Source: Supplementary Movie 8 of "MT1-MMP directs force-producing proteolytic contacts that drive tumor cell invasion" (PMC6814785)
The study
The authors culture invasive MDA-MB-231 human breast tumour cells on or in type I collagen and examine how invadopodia (actin-based, matrix-degrading cell-matrix contacts) are organised, how they change over time and how they relate mechanically to the collagen fibres, using live imaging, drugs, gene knockdown, electron microscopy and laser cutting.

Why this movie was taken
It is one of a set of drug-addition movies. Cells express Tks5-GFP (green), a scaffold protein that marks invadopodia, and sit on a thin layer (about 5-10 µm) of fluorescent type I collagen (magenta). Filming starts in DMSO (vehicle) medium; para-nitroblebbistatin (label 'pnt-Blebbi', 10 µM), a non-phototoxic inhibitor of non-muscle myosin II, is added about 15 min after the start; the label at upper right shows the current condition. Single merged panel, spinning-disk confocal, one image per min for 1 h; clock in h:min. Scale bar 10 µm.

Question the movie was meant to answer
What, if anything, happens to the Tks5-positive structures and the surrounding collagen when myosin II is inhibited?

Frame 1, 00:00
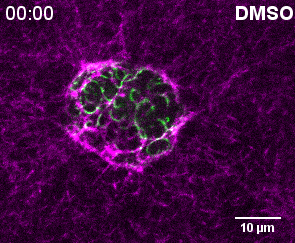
The ventral surface of what is probably a single MDA-MB-231 cell is engaging and remodelling the collagen beneath it through elongated invadopodia. In work on such cells, Tks5 scaffolds the membrane and actin machinery, including N-WASP and Arp2/3, at sites where the cell contacts fibres, and the protease MT1-MMP accumulates there to cleave collagen. Arp2/3-driven actin assembly can also push on fibres, while myosin II can pull on the network through contractile actin bundles.

Tks5 here forms arcs and near-complete rings, many following collagen strands, with overlap along several of them. The rings and arcs border openings of a few micrometres with little collagen signal, such as the oval near the cell's edge. Dense collagen lines the roughly 25 µm footprint and the partitions between openings, and one bundle extends outward from the margin. The cell has therefore probably cleared and displaced fibres already, though one frame cannot separate cleavage from pushing or pulling, nor show whether the rings are growing.

This is the vehicle baseline. If myosin II supplies the force, inhibiting it should stall the rings or let collagen relax; if actin polymerisation and proteolysis suffice, rings should persist or keep expanding.

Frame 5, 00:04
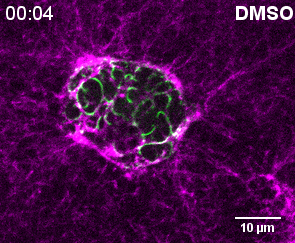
The invadopodia are actively growing and turning over in vehicle, so this baseline is not static. The Tks5-lined oval near the cell's edge lengthens from about 5.5 to 7 µm over four minutes, and its collagen-poor interior widens with it. On the opposite side of the cell, Tks5 fragments consolidate into a smoother, slightly larger ring. Beside the large opening, short Tks5 pieces become one long arc that bows toward the margin, while other arcs fade and a new one appears across the opening within a minute. Scaffold is therefore probably being exchanged and reassembled as contacts move.

Tks5 stays at the boundary between collagen and cleared space, which fits actin assembly pushing fibres outward while proteolysis loosens them. The cell may also be pulling: collagen beyond its upper flank creeps about 0.4 µm toward it while collagen on other sides hardly moves, so stage drift does not explain it, and myosin II is still uninhibited. Strands radiating from the rim look more distinct, which fits tension, but collagen also appears far from the cell, so a focus shift may explain that part.

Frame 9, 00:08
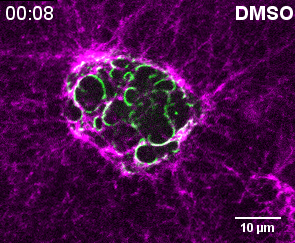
The invadopodia keep widening the cleared spaces in vehicle, and the collagen bordering them yields outward. The oval near the cell's edge lengthens from about 7 to 9.5 µm. The ring on the opposite side, now a large oval, grows mainly across its short axis, from about 5.6 to 6.7 µm, becoming rounder. In the cell's interior, two short Tks5 arcs vanish within a minute, leaving a larger collagen-poor space. Over the next few minutes Tks5 concentrates along the far border of that space, and the nearly straight collagen partition there bows into the edge oval. A nearby arc advances about 2 µm with collagen along its outer face, and Tks5 fragments close into a small ring. Tks5 signal rises by about 30% over the whole cell at 00:08, so brightness alone is not recruitment.

A strand bending ahead of a Tks5 arc fits local pushing, probably by Arp2/3-driven actin polymerisation, while proteolysis may weaken the fibres. The collagen-lined margin moves outward by roughly 1.5 µm near the projecting bundle. More distant collagen is nearly still on most sides, but beyond the upper flank it creeps toward the cell at about 0.1 µm/min. Local pushing and longer-range pulling therefore coexist, and myosin II could supply the pull.

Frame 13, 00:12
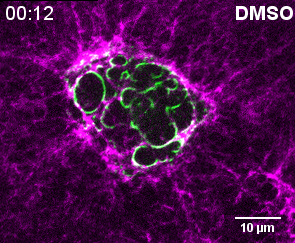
Still in vehicle, the cell is thinning the partition between two neighbouring cleared spaces while it builds new contacts on the outer wall. The strand dividing the large central opening from the one at the cell's edge loses continuous Tks5 around 00:11, leaving fragments and a short oblique piece. Its collagen grows fainter in the middle but is still traceable at 00:12, so the two spaces have not merged. Meanwhile a longer Tks5 arc assembles on the outer, collagen-lined wall of the edge opening. Thinning under a patchy scaffold fits gradual proteolysis, probably by MT1-MMP, with invadopodia re-forming on fibres that still resist, though the strand may also have tilted partly out of the focal plane.

Growth is uneven. The large oval lengthens from about 8 to 9 µm at unchanged width as its Tks5 rim becomes more continuous, and a small ring closes at the upper margin. A small ring beside the oval, however, narrows and opens into a fragment among collagen, perhaps squeezed by its neighbours. Turnover, thinning and collapse therefore all precede myosin II inhibition and should not be attributed to the drug later.

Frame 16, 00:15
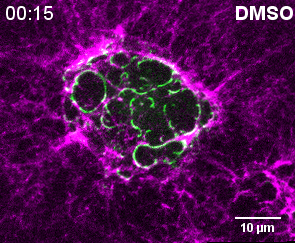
The invadopodia are still expanding and rewiring their contacts at the end of the vehicle period. The large oval widens from about 6.7 to 7.5 µm at nearly constant length, while the far wall of the edge opening moves outward by roughly 1 µm. The footprint is therefore pushed apart on opposite sides, which fits actin-driven pushing on proteolytically weakened collagen more than net contraction. The inward creep of collagen beyond the upper flank slows to about 0.03 µm/min, so pulling there is already weakening before any inhibitor is added.

Inside, two separate Tks5 arcs join by 00:14 into one sinuous line beneath the upper opening, as the other half of a hooked arc disappears. The thin partition between the central and edge openings persists, and by 00:15 broken Tks5 arcs along it bow toward the central opening, rounding the edge opening. The cell has thus loaded the weakened strand with scaffold again, and the strand yields sideways.

Several rims fragment together at 00:15 while diffuse Tks5 signal inside the cell doubles within one minute, so a small focal shift probably contributes. Myosin II is still uninhibited.

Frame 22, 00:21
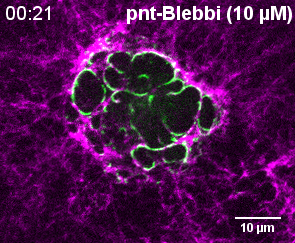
With myosin II newly inhibited, the cell keeps its invadopodia and goes on opening collagen, so neither seems to need full myosin II activity in these first minutes. The upper opening pushes its Tks5 rim about 1.5 µm toward the collagen margin and becomes smoother and more continuous, mostly after 00:18. Beyond the edge opening, a pocket with patchy Tks5 becomes a nearly complete oval ring. This fits actin assembly and proteolysis working without strong contraction.

The partition beside the central opening now loses Tks5 and collagen signal over its upper part, nearly joining the two spaces. Interior arcs also fade, but such turnover occurred in vehicle. The large oval lengthens and narrows slightly.

The collagen bundle projecting from the margin near the edge opening fades, which might suggest slackening. The collagen around the cell does not recoil, however: beyond the upper flank it still creeps inward at about 0.03 µm/min, as it did just before the drug. No sudden release of stored tension is therefore visible, and the advancing margin or the focus change near drug addition could explain the faded bundle.

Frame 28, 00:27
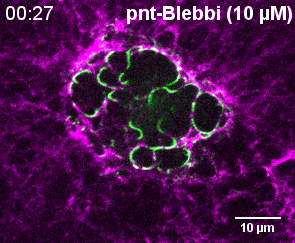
The cell keeps pushing collagen aside with myosin II inhibited, and some rings grow fast. The oval Tks5 ring beyond the edge opening widens from about 4 to 6.5 µm and lengthens by about 1 µm. Its outer wall moves outward while its inner wall bulges into the neighbouring opening. Relaxing tension alone would not readily drive both walls apart, so local actin assembly, probably Arp2/3-driven, is the better explanation, with proteolysis softening the fibres. Near the lower margin, another opening expands sideways, thinning the collagen wedge beside it into a single strand as its neighbour closes into a ring.

Meanwhile, interior partitions fail. The long strand across the central opening loses continuity at its lower end, and its Tks5-rich remainder curls into an S by 00:26, as a severed, unloaded fibre might. The border between the upper and central openings also fades in part, while a transient Tks5 arc grows and disappears within the upper opening. On the opposite side, the large oval's Tks5 rim begins to break up from about 00:25.

Dense collagen tufts persist at the margin, and the inward creep beyond the upper flank has stopped by about 00:24 without visible rebound. The cell may therefore no longer pull there, but the creep was already slowing in vehicle, so the drug need not be the cause.

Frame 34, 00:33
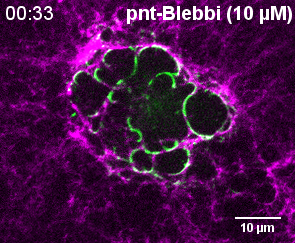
With myosin II inhibited for nearly 20 minutes, the cell still enlarges its invadopodial rings. The Tks5 oval beyond the edge opening widens from about 6.7 to 9.6 µm and lengthens by roughly 1 µm, becoming rounder. Its inner wall travels farther than the collagen-backed outer wall, as expected if actin-driven pushing, probably Arp2/3-dependent, meets less resistance from the weakened interior. The large oval on the opposite side behaves differently: it reaches about 9 µm wide by 00:30 and then stops, its Tks5 reduced to separate arcs on a collagen outline.

The upper Tks5 strand elongates, joins a short hook by 00:29 and bows nearly 2 µm into the upper opening, enlarging the space behind it. The border between the upper and central openings separates from its collagen anchors around 00:30, and its remainder arches about 3 µm into the upper opening, ending in a hook. Proteolytic severing probably frees such strands; stored bending stress or continuing actin assembly could curl them.

Another interior arc moves against the lower wall and disappears by 00:29, so turnover continues too. Dense marginal collagen persists, arguing against wholesale recoil driving expansion.

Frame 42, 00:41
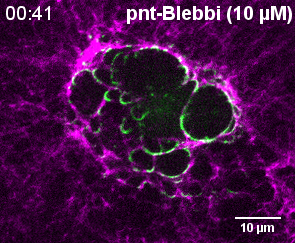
The cell drives its largest expansion yet with myosin II still inhibited, opening collagen mainly by sweeping partitions aside. The hooked strand in the upper opening joins the rim at 00:34 and loses its middle by 00:36; its outer end lies along the rim while a short inner arc remains for about another minute, so the strand probably parts and is absorbed or disassembled. From about 00:37 the partition with the neighbouring opening moves roughly 5 µm, most of it within three minutes, widening the upper opening from about 8.5 to 16 µm and squeezing its neighbour into a narrow pocket. Such speed probably needs a severed strand, by proteolysis, followed by actin-driven pushing or elastic recoil.

The Tks5 ring at the edge grows from about 9.5 to 11.6 µm wide. Its collagen-backed outer wall now moves about twice as far as the inner one, so my earlier inference of less resistance toward the interior does not hold generally.

The sinuous interior strand breaks into curls and new short arcs appear nearby, so Tks5 assembly continues. Tks5 arcs also become clearer on collagen beyond the lower margin, suggesting new contacts farther out, while the established lower rings barely change.

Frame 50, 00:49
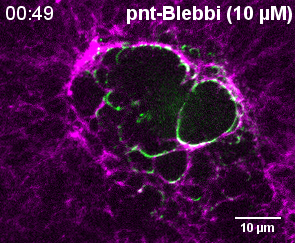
With myosin II inhibited for over half an hour, the cell still enlarges its Tks5-bounded openings. The edge ring grows from about 11.6 to 13.4 µm wide and 12.3 to 14.3 µm long, with opposite walls moving apart. Collagen stays dense against its outer wall, which fits local actin-driven pushing and compression of fibres. Its upper inner wall, meanwhile, loses Tks5 and thins into an interrupted line by 00:49, probably as proteolysis weakens it.

The large oval at the opposite margin behaves differently: it has not widened since about 00:30, and the Tks5 arcs left on its rim, which had been thinning for some twenty minutes, are mostly gone by 00:46, while its collagen outline persists. Scaffold loss and the end of outward pushing thus go together at this ring over a slow decline, though which causes which is not shown.

The interior clears as curls, small partitions and the border flanking the upper opening disappear. One arc strengthens by 00:44 and leaves its position after 00:46, so assembly and loss continue. Small new arcs beyond the upper margin suggest contacts forming on intact collagen.

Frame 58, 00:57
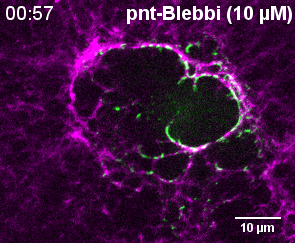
With myosin II inhibited for about 40 minutes, the cell breaks its largest ring into the main opening while building new ones farther out. The thinned inner wall of the edge ring parts around 00:50-00:52, and the gap persists and widens, supporting real severing, probably by proteolysis, over a brief loss of focus. The lower remnant keeps its Tks5 and bows about 2.4 µm into the main opening, roughly half of that in the last minute. The upper remnant shortens into a stub near the margin. Release of elastic stress or continued actin-driven pushing could bend the freed strand; strong contraction seems unnecessary. The outer wall still advances about 1 µm against dense collagen.

Below this ring, a Tks5 arc assembles by 00:53 and helps border a clearer opening, and arcs beyond the upper margin enlarge into a partial loop, confirming the new contacts suspected earlier. Interior curls dwindle to puncta, and the long lower arc loses Tks5 after 00:54, so scaffold appears to persist mainly on fibres still being remodelled.

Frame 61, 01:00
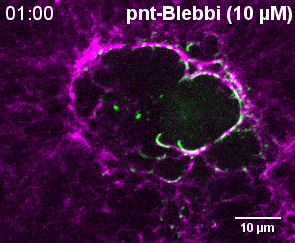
With myosin II inhibited for about 45 minutes, the cell keeps bending freed strands aside as the ruptured edge ring merges with the main opening. The lower remnant's Tks5-rich hook swings about 3 µm away from the former ring centre, mostly by 00:59, then slows. It stays curled, with little collagen signal at its tip, so release of elastic stress, actin pushing from its concave side, or both could explain the motion. Beside its base, a second Tks5 spur appears by 00:58, perhaps a fibre peeling from the bundle, while the upper stub shortens into the rim. The collagen-backed outer wall now barely moves.

The small lower ring regains a continuous Tks5 arc by 01:00 without visibly widening, which weakens my earlier link between scaffold persistence and active remodelling.

In this cell, then, neither Tks5 assembly nor collagen clearing shows a clear need for full myosin II activity. That favours actin assembly with proteolysis, although neither was tested here.

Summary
Invadopodia in this MDA-MB-231 cell form Tks5-lined arcs and rings along collagen fibres. Known work links Tks5 to N-WASP and Arp2/3, and invadopodial actin assembly to fibre pushing alongside MT1-MMP proteolysis (PMC7480108); here, fibres probably bend under local pushing and part after cleavage.

In vehicle (00:00-00:15) the system was already active. Rings closed and widened, arcs turned over within minutes, and the collagen-lined footprint grew from about 26 to 32 µm across by 00:12. Collagen beyond the upper flank crept about 1 µm toward the cell, slowing before the drug, so some pulling probably accompanied the pushing.

After myosin II inhibition, Tks5 structures persisted and collagen kept being displaced. The edge ring widened from about 4 µm at 00:21 to 13.4 µm at 00:49. A partition beside the upper opening moved roughly 5 µm after 00:37. The ring's inner wall parted at 00:50-00:52, and the freed remnant curled into the main opening. By 01:00 the footprint reached about 38 µm, its interior had largely merged and lost Tks5, and new arcs marked collagen farther out.

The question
Inhibiting myosin II did not visibly abolish Tks5 invadopodia or stop collagen clearing. Rings kept assembling, expanding and bending fibres (compare 00:12 with 00:27 and 00:41). The inward creep of collagen ended by about 00:24, with no prompt recoil. Expansion therefore probably does not require full myosin II activity.

The study's other movies, one cell each, agree. An untreated cell widened its largest ring from about 6 to 13 µm between 00:15 and 01:00, much like the edge ring here. ROCK inhibition with Y-27632 left rings assembling and openings expanding, whereas CK-666, an Arp2/3 inhibitor, broke Tks5 arcs into puncta within minutes and nearly stopped the openings. Under the protease inhibitor GM6001, rings stayed small and numerous.

The movie answers partly. It shows persistence clearly, but not whether the drug changes the rate: the footprint spread more slowly after the vehicle period, yet different rings were growing and this could be normal ageing of the site. Nothing confirms how fully myosin was inhibited. Actin pushing and proteolysis are not reported directly in this cell.

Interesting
Freed strands curl into Tks5-rich hooks (00:27, 01:00), and similar curls appear with Y-27632. Actin assembling on one face might bend them, or stored elastic stress might be released. The curling is clear, its cause uncertain. Laser-cutting strands with and without Arp2/3 inhibition, while imaging actin, would separate these.

Tks5 loss and ring arrest go together slowly: the large oval's rim broke up from about 00:25, it stopped widening near 00:30, and Tks5 was mostly gone by 00:46. Yet a lower ring kept Tks5 without widening, so scaffold may be necessary but not sufficient. Confidence is low, with two rings. Tracking many rings in z-stacks, with acute Tks5 or actin disruption, would test it.

The interior merges into one large opening here and with Y-27632, while the untreated cell still had many separate rings at 01:00. Low contractility might favour merging, a guess from single cells. Activity also shifts: by 01:00 Tks5 is sparse on the older side, while arcs and puncta, rising below the lower margin from about 00:30, mark new contacts farther out. The cell may be spreading or repolarising. A membrane marker and several matched one-hour vehicle cells would help.

